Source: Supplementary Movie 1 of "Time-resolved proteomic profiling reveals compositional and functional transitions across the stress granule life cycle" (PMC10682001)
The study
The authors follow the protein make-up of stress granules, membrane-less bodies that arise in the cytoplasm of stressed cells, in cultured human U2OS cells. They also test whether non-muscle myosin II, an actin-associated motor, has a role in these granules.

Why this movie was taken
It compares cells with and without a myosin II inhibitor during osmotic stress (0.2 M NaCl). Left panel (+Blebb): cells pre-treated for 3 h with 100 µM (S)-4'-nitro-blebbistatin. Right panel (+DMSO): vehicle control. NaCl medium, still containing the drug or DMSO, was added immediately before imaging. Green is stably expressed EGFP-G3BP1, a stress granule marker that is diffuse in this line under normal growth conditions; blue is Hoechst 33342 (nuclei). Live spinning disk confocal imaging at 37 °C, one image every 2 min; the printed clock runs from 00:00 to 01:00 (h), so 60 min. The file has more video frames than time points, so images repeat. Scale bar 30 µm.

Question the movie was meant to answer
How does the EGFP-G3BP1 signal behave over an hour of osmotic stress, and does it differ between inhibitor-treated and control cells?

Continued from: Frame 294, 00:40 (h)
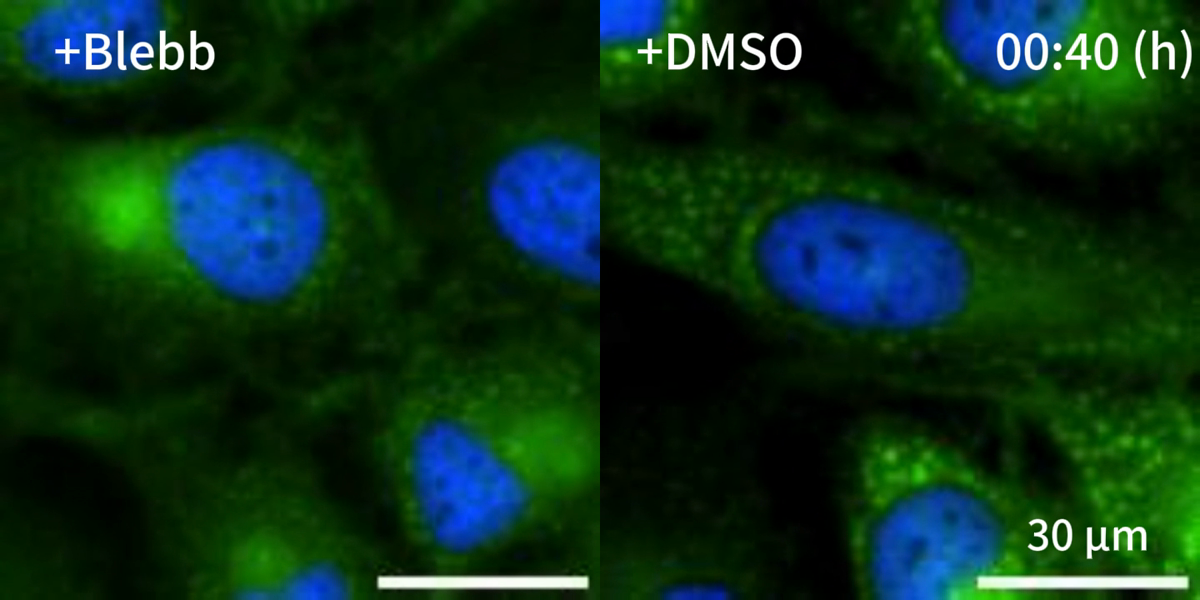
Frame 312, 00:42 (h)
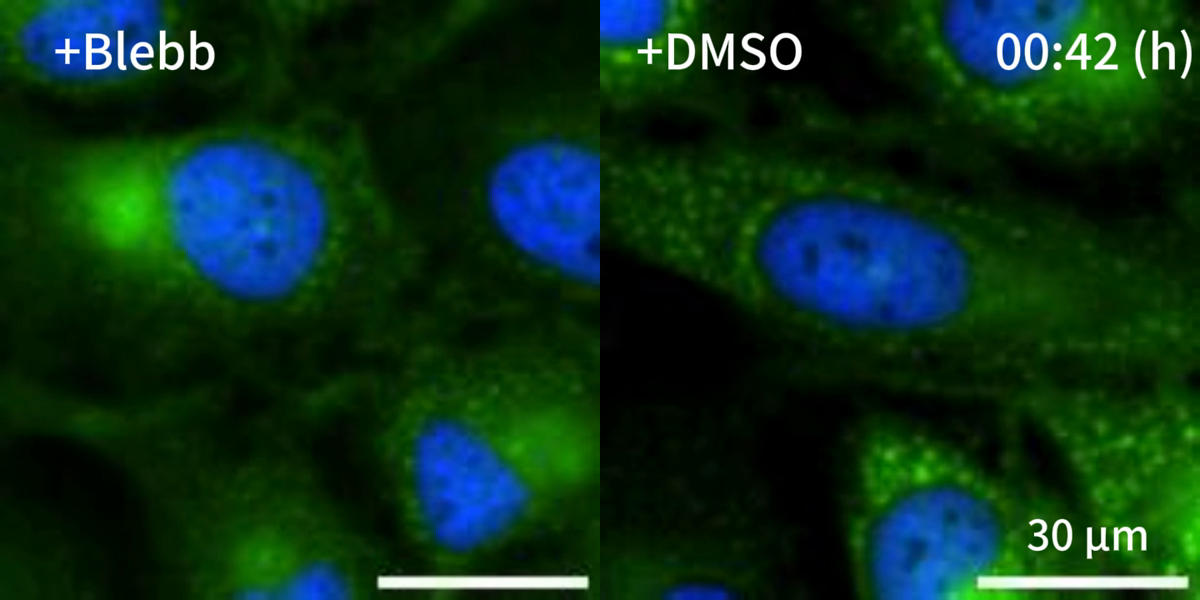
The control cells hold their small G3BP1 condensates in place without clear net growth. In the bright lower cell, the main foci keep the positions and nearly the brightness they had at 40 min. The one at the nuclear edge is only slightly brighter than a second focus, so 42 min into stress the cell still has many small condensates and not a few large granules.

The lower-right control cell shifts its margin, widening the gap to its neighbour, and a thin bright line now leads through its speckled cytoplasm to a bright focus already present at 40 min. Many foci around the line stay round, so whole-cell motion, the likely cause of the streaks at 28 min, fits less well here. The line could be a membrane fold or several foci lined up along a cytoskeletal fibre. With neither actin nor microtubules labelled, and only one clear time point, it cannot show transport.

The blebbistatin-treated cells keep their specks around the central and triangular nuclei, no clearly stronger than before. The central cell's thin edge away from the bright pool is better outlined, probably as the cell pulls back from its neighbour while its condensation remains weak.

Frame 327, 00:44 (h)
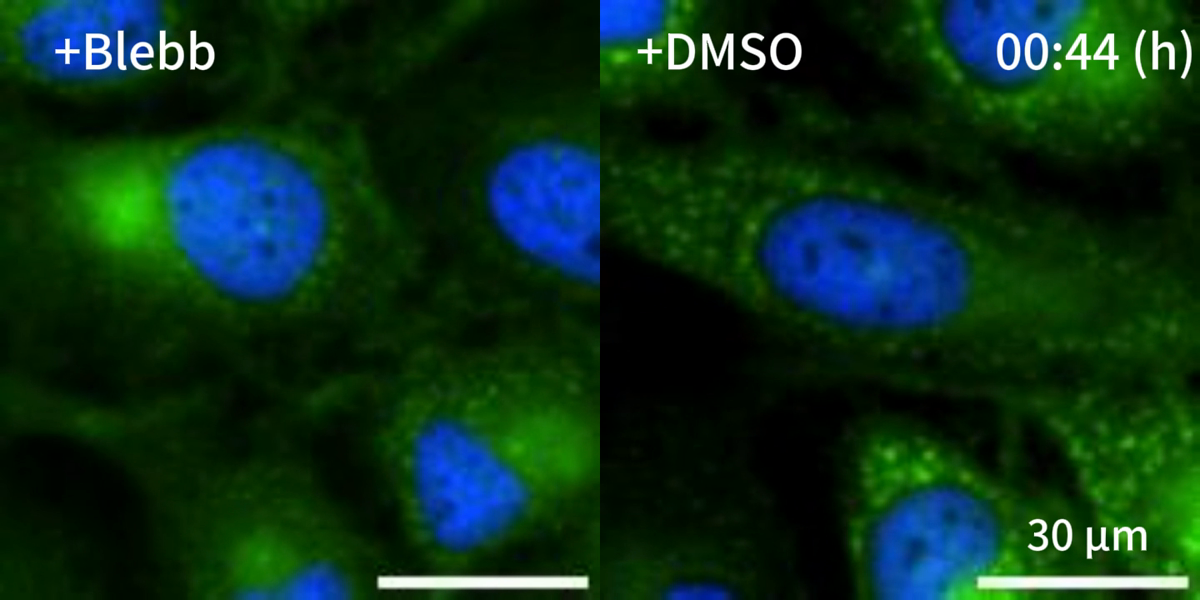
The control cells still hold many small G3BP1 condensates that stay put and grow little. In the lower-right cell, the thin line of 42 min is gone by 44 min, but the bright focus at its end remains in the same place. The line was therefore transient while the condensate was not. A passing membrane fold fits this better than foci held along a stable fibre. The same cell's margin retreats a little more and the gap beside it widens, so the cell is still changing shape as it shrinks.

In the bright lower cell, one focus beside the nucleus brightens without shifting. Brightness alone has reversed before, so this is not yet growth.

The blebbistatin-treated cells keep only faint specks in the thin cytoplasm around the central and triangular nuclei. The central cell's edge stays outlined against the dark gap, so its retraction is holding. The gap in condensation from control does not visibly narrow.

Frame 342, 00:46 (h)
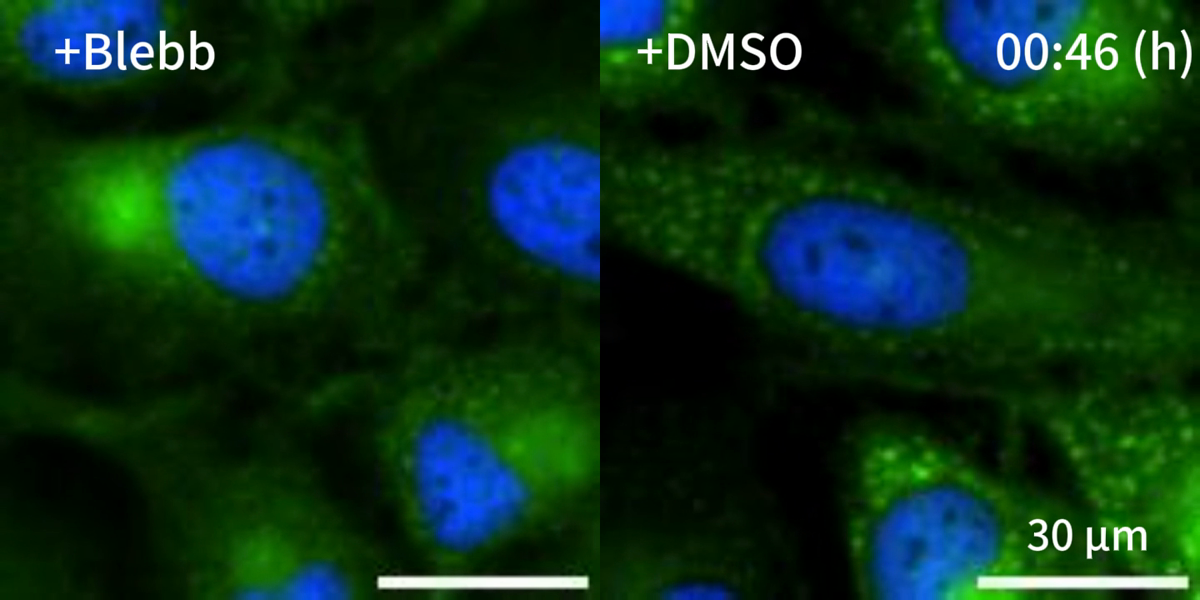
The control cells show no clear net growth of their G3BP1 condensates, which stay where they were. In the bright lower cell, the nuclear-edge focus brightens to stand out by 46 min, next to the same separate neighbours as before. Those neighbours have remained distinct from it for more than 20 min at a spacing of about 3 µm, so close foci in this cell are not readily fusing. The lower-right cell's main foci also hold, and the thin process beside it persists.

In the elongated cell, four small foci form a row parallel to the lower edge, spaced about 3 µm apart. They can be followed back to about 24-26 min, so the row is not a chance alignment of one moment. Fibres running along the cell, or the narrow strip of cytoplasm at its margin, could confine them this way, but actin is unlabelled.

The blebbistatin-treated cells do not visibly change. Their specks stay faint around the central and triangular nuclei, so 46 min of stress has still not brought them to the control state.

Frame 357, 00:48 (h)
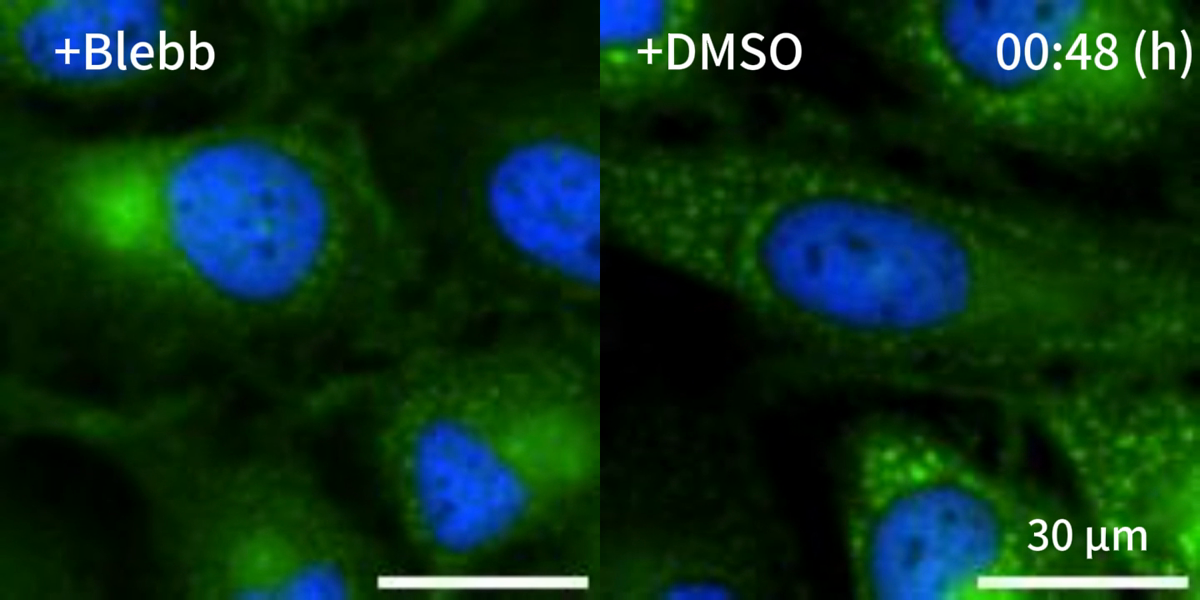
The control cells hold their G3BP1 condensates at roughly the same size and in the same places. In the bright lower cell, the nuclear-edge focus is still the brightest at 48 min, and the neighbour about 2 µm away brightens beside it while remaining separate. Two bright condensates this close that do not join suggest that something, perhaps crowding or the cytoskeleton, keeps them from meeting, or that their surfaces do not readily coalesce. In the elongated cell, the row of small foci keeps its place and spacing, so these too are probably held by something slow-moving. The lower-right cell's prominent foci hold as well while its margin shifts slightly, so small shape changes need not scatter condensates.

In the blebbistatin-treated cells, the central cell's thin edge stays outlined and the specks remain faint. They too keep their positions, so weak force has not set them loose, and the gap from control does not visibly narrow.

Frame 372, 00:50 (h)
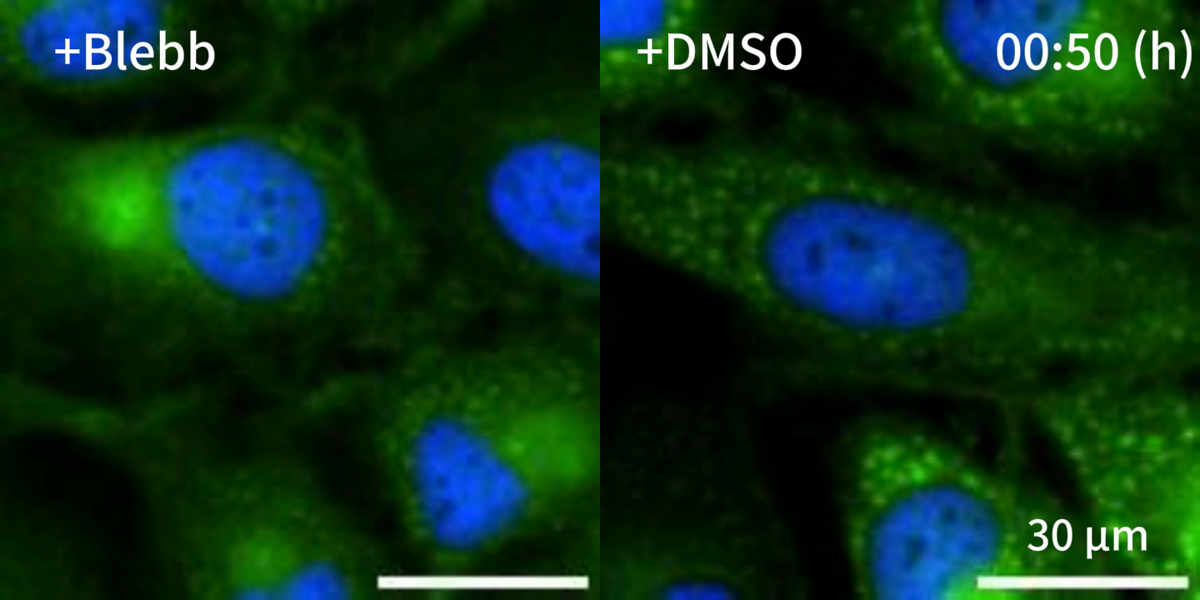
The control cells again show no clear net growth, and their G3BP1 condensates keep their layout. In the bright lower cell, the three main foci all dim somewhat by 50 min without moving. Several separate condensates dimming together suggests a small change in depth or focus, not dissolution of any one of them. In the elongated cell, the row of foci near the lower edge keeps its spacing and brightness, and foci on the speckled side remain crisp, so a focus change across the whole field is unlikely and slow anchoring there remains plausible. In the lower-right cell, a focus brightens beside an established one, again as a separate point.

The blebbistatin-treated cells hold their specks beside the triangular and central nuclei with no clear change. Condensation there has levelled off well below control, which argues against a process that is merely running late.

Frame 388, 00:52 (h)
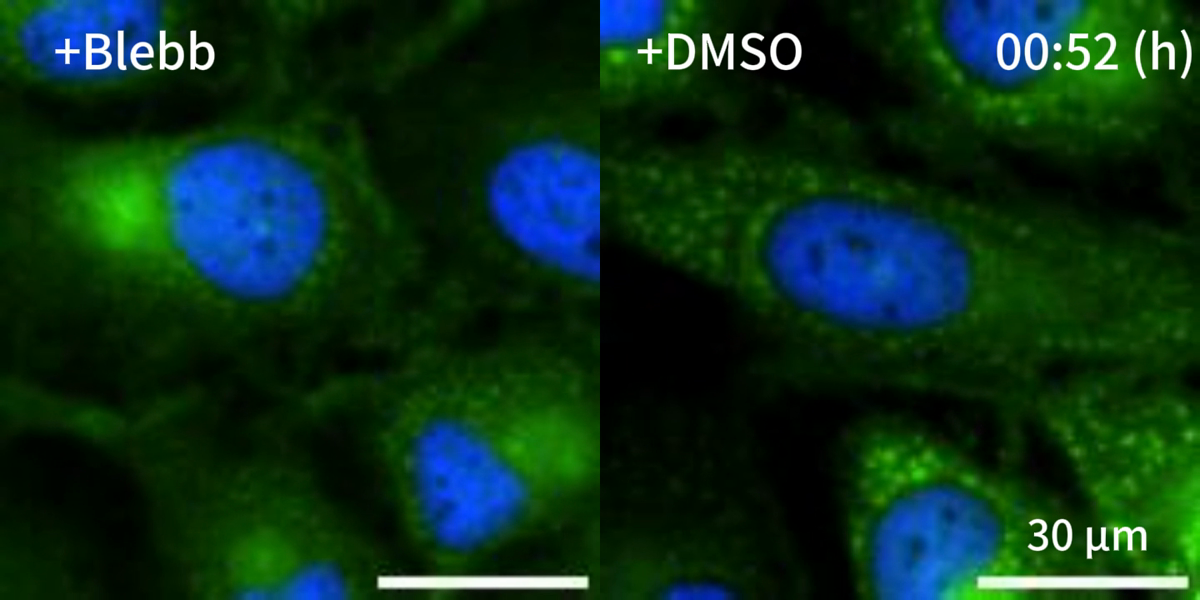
The control cells keep their condensates small and in place, with no clear net growth. In the elongated cell, the row of foci near its lower edge is still there at 52 min, at the same spacing, having moved only slightly inward with the cell margin. Foci that move with the margin and keep their spacing are probably embedded in the same slow cytoplasm or attached to structures along the edge, although nothing is labelled to test it.

In the bright lower cell, the main foci beside the nucleus hold their positions and recover a little brightness, and the lower-right cell keeps its prominent foci as its margin shifts slightly. The picture in all three cells is of many long-lived condensates, not of granules that keep forming and dispersing.

The blebbistatin-treated cells do not visibly advance: specks beside the triangular nucleus remain small, and those around the central nucleus stay faint, so condensation still lags far behind control.

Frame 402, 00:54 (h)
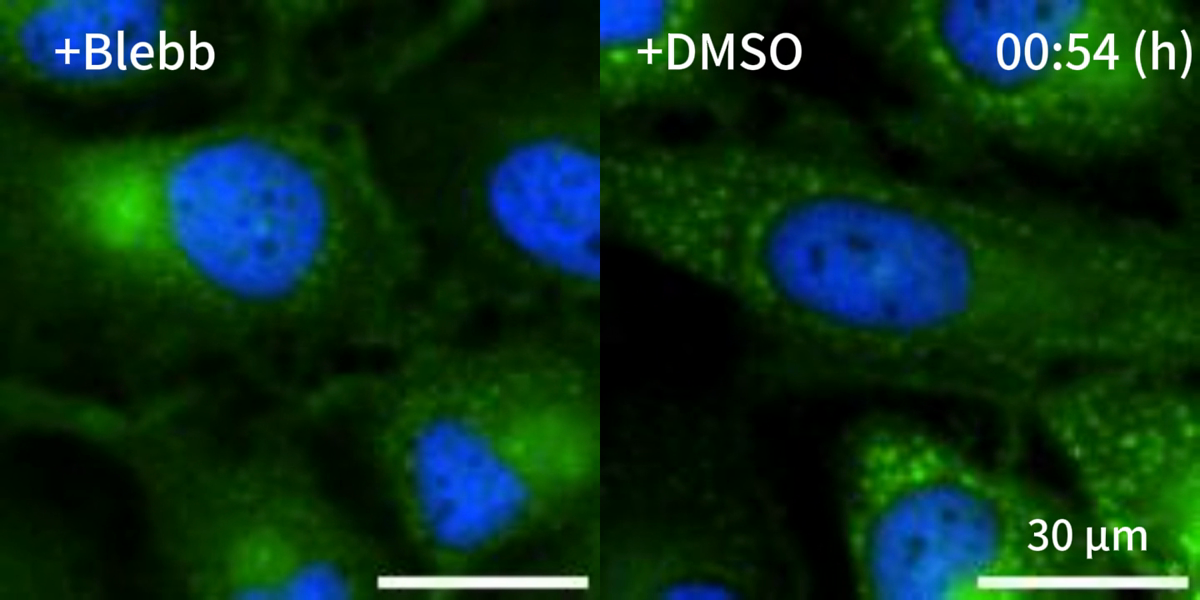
The control cells keep their small G3BP1 condensates in place and barely enlarge them. In the bright lower cell, the nuclear-edge focus strengthens slightly and its neighbours remain separate points around it. In the lower-right cell, a focus near the margin is bright at 54 min, but it has sat there for at least 10 min, so it is an established condensate and not a new one. The thin process beside this cell persists.

In the elongated cell, the row of foci near the lower edge is marginally dimmer in the same place, while foci on the opposite, speckled side of the nucleus are as sharp as before. The change is too small to read as dissolution, and the unchanged layout still allows weak confinement.

In the blebbistatin-treated cells, specks beside the triangular nucleus do not clearly change, so their condensation still looks weak.

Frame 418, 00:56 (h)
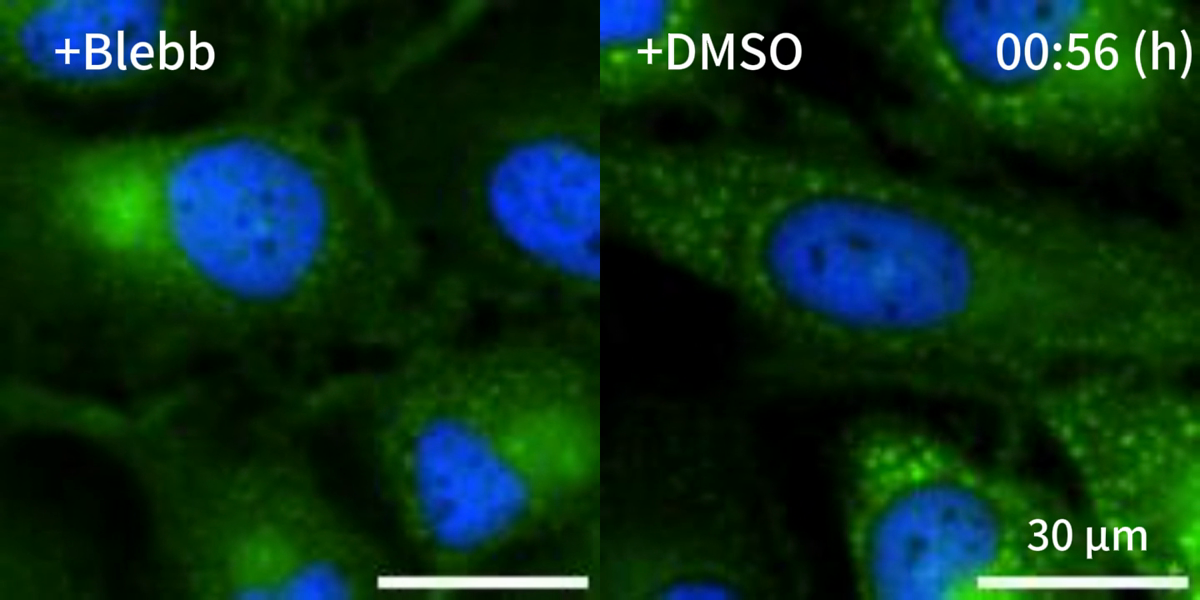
The control cells still hold many small G3BP1 condensates in a steady layout, with no net growth 56 min into stress. In the bright lower cell, the nuclear-edge focus brightens again and the neighbouring foci remain clearly separate. Condensates that sit this close for so long without joining make rapid, liquid-like fusion unlikely here, although slow fusion, or partners lying at different depths, cannot be excluded.

In the elongated cell, foci on the speckled side and the row near the lower edge are unchanged, and the row keeps its place. In the lower-right cell, the prominent foci stay put while its margin edges back slightly.

The blebbistatin-treated cells keep faint specks, with those beside the triangular nucleus no clearer than before. The central cell's thin edge is outlined a little more strongly against the dark gap, so its margin is still pulling back or thinning while condensation stays weak.

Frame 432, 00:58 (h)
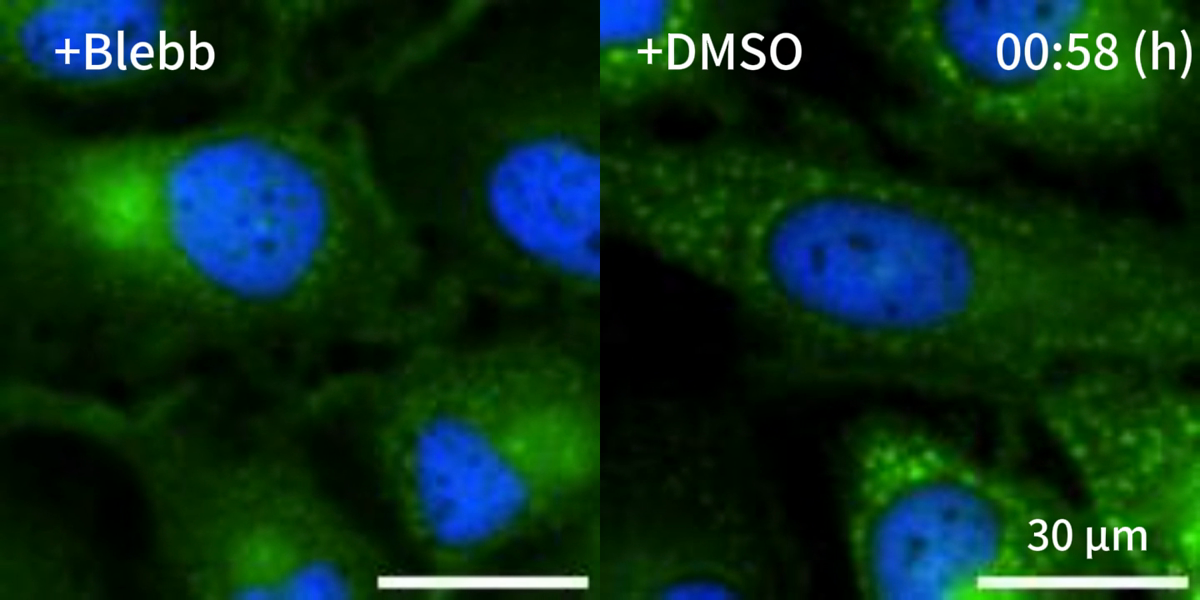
The control cells hold their small G3BP1 condensates in place without net growth. In the bright lower cell, the nuclear-edge focus and its separate neighbours are unchanged in position and nearly so in brightness. In the lower-right cell, the prominent foci also hold as the dark gap along its margin widens slightly, so this cell still loses ground while its condensates persist. Foci on the elongated cell's speckled side remain crisp.

The row near that cell's lower edge stays in place. Its foci have kept roughly even spacing for over half an hour while shifting slightly together, which fits real condensates sharing slow cytoplasm or a common structure along the margin. What holds them is a guess, since no cytoskeleton is labelled.

The blebbistatin-treated cells keep only faint specks in thin cytoplasm, with no lasting gain. Nearly an hour into stress, their condensation remains weaker than control, although this movie cannot separate poor nucleation from poor growth.

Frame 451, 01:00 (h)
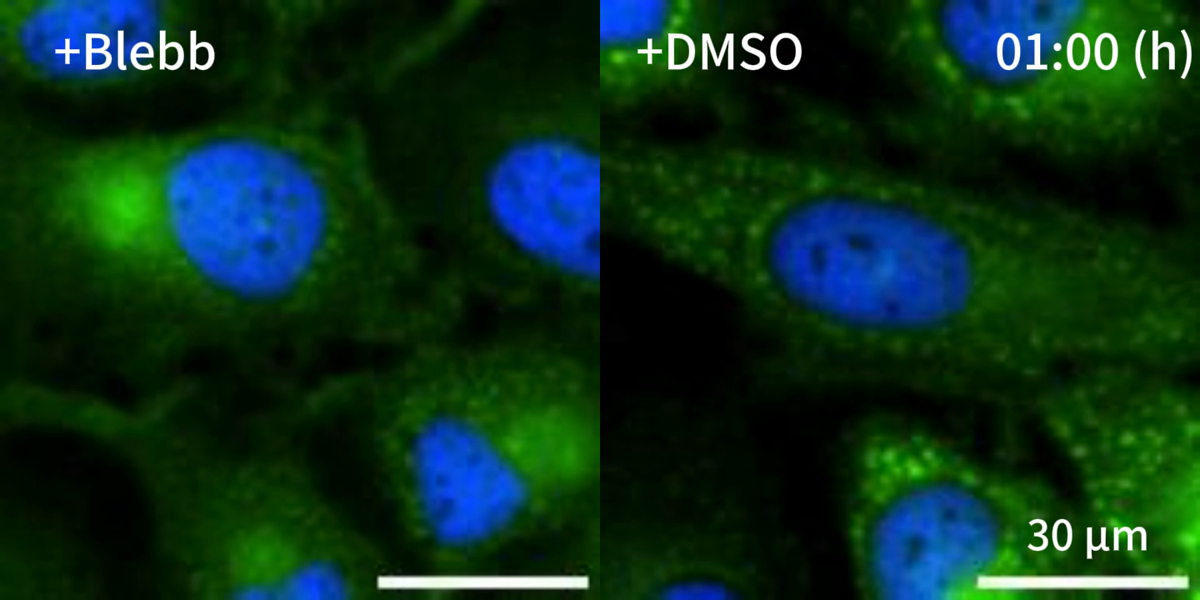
The control cells end the hour with many small, long-lived G3BP1 condensates. In the bright lower cell, the nuclear-edge focus is still the brightest, with its neighbours separate beside it, and in the lower-right cell the prominent foci stand out as separate points. In the elongated cell, the row near the lower edge is still present, though its outermost focus has slid along the margin and the spacing is less even, so whatever holds these foci does so loosely.

In the blebbistatin-treated cells, specks around the central and triangular nuclei are distinct but remain faint. Over the hour, condensation began in both groups, only a few minutes later with the inhibitor in the central and triangular cells, and then levelled off: treated foci stayed at roughly half to two-thirds of the contrast control foci reached. Myosin II activity therefore probably supports how strongly granules build up more than when they start. Inhibition could also act indirectly, through cell shape, water loss or a weaker stress response, and only a few cells, differing in brightness and thickness, are compared here.

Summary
Hyperosmotic medium draws water from cells and crowds their contents. In other work, G3BP1 cross-links mRNA released by stalled translation, but sorbitol granules in U2OS cells can form without G3BP1/2 or eIF2α signalling [PMC8712688], so crowding may matter as much here. At 00:00, EGFP-G3BP1 was diffuse in both groups. Control cells turned speckled at about 6-8 min, at many sites at once, and most of their contrast was gained by 20-30 min, with a modest later gain. Foci brightened without becoming measurably wider, and many could be followed for 20-50 min, shifting about 0.3 µm per 2 min. In the bright lower cell, two neighbouring foci stayed separate for more than half an hour. Blebbistatin-treated cells showed faint specks by about 10-12 min around the triangular and central nuclei, largely levelling off by about 30 min; a third treated cell turned faintly grainy later. Myosin II probably promotes how strongly condensates build up, but the movie does not show how.

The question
Partly answered. Under osmotic stress, control EGFP-G3BP1 goes from diffuse (00:00) to speckled by 8 min, is clearly punctate by 22 min and stays so to 60 min. Treated cells start equally diffuse, begin about 2 min later in two cells, and stay weaker: at the end their brightest foci rise about 15-17% above local background, against 21-29% in control (7-13% is already present at the start). The effect is mainly weakening, with little delay, and not complete block. If the panels are displayed alike, reporter level is an unlikely explanation, since thin cytoplasm of the triangular treated cell is about as bright as that of the elongated control cell. Poor focus is also unlikely, because Hoechst edges are equally sharp. Size and cause remain uncertain: each panel holds few cells, thick cytoplasm can hide foci, and the drug could act indirectly.

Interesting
First, nuclei shrink in both panels from the first minutes. Over the hour the elongated control nucleus loses about 31% of its outlined area, the triangular treated one 22% and the central treated one 12%. Stress therefore reached the treated cells, and with such spread between two of them a drug effect on compaction cannot be claimed. Measure cell and nuclear volumes in z-stacks and match volume loss between treatments.

Second, condensates are long-lived, nearly stationary and slow to fuse. In the elongated cell they drift with the retreating cytoplasm, and a row near its lower edge persists from about 24 min. Treated foci wander no more than control ones, perhaps less (about 0.35 against 0.5-1.1 µm in 20 min after removing shared drift). The pattern is clear; its cause, whether crowding, cytoskeleton or lack of myosin-driven stirring, is a guess. Fast 3D tracking with actin labelled, and photobleaching recovery, would separate these.

Third, gaps widen between cells in both panels, and a thin, outlined edge develops along the central treated cell from about 30 min. Shrinkage may pull edges back even with myosin II inhibited. I am moderately sure; membrane and actin labels with isotonic controls would test it.

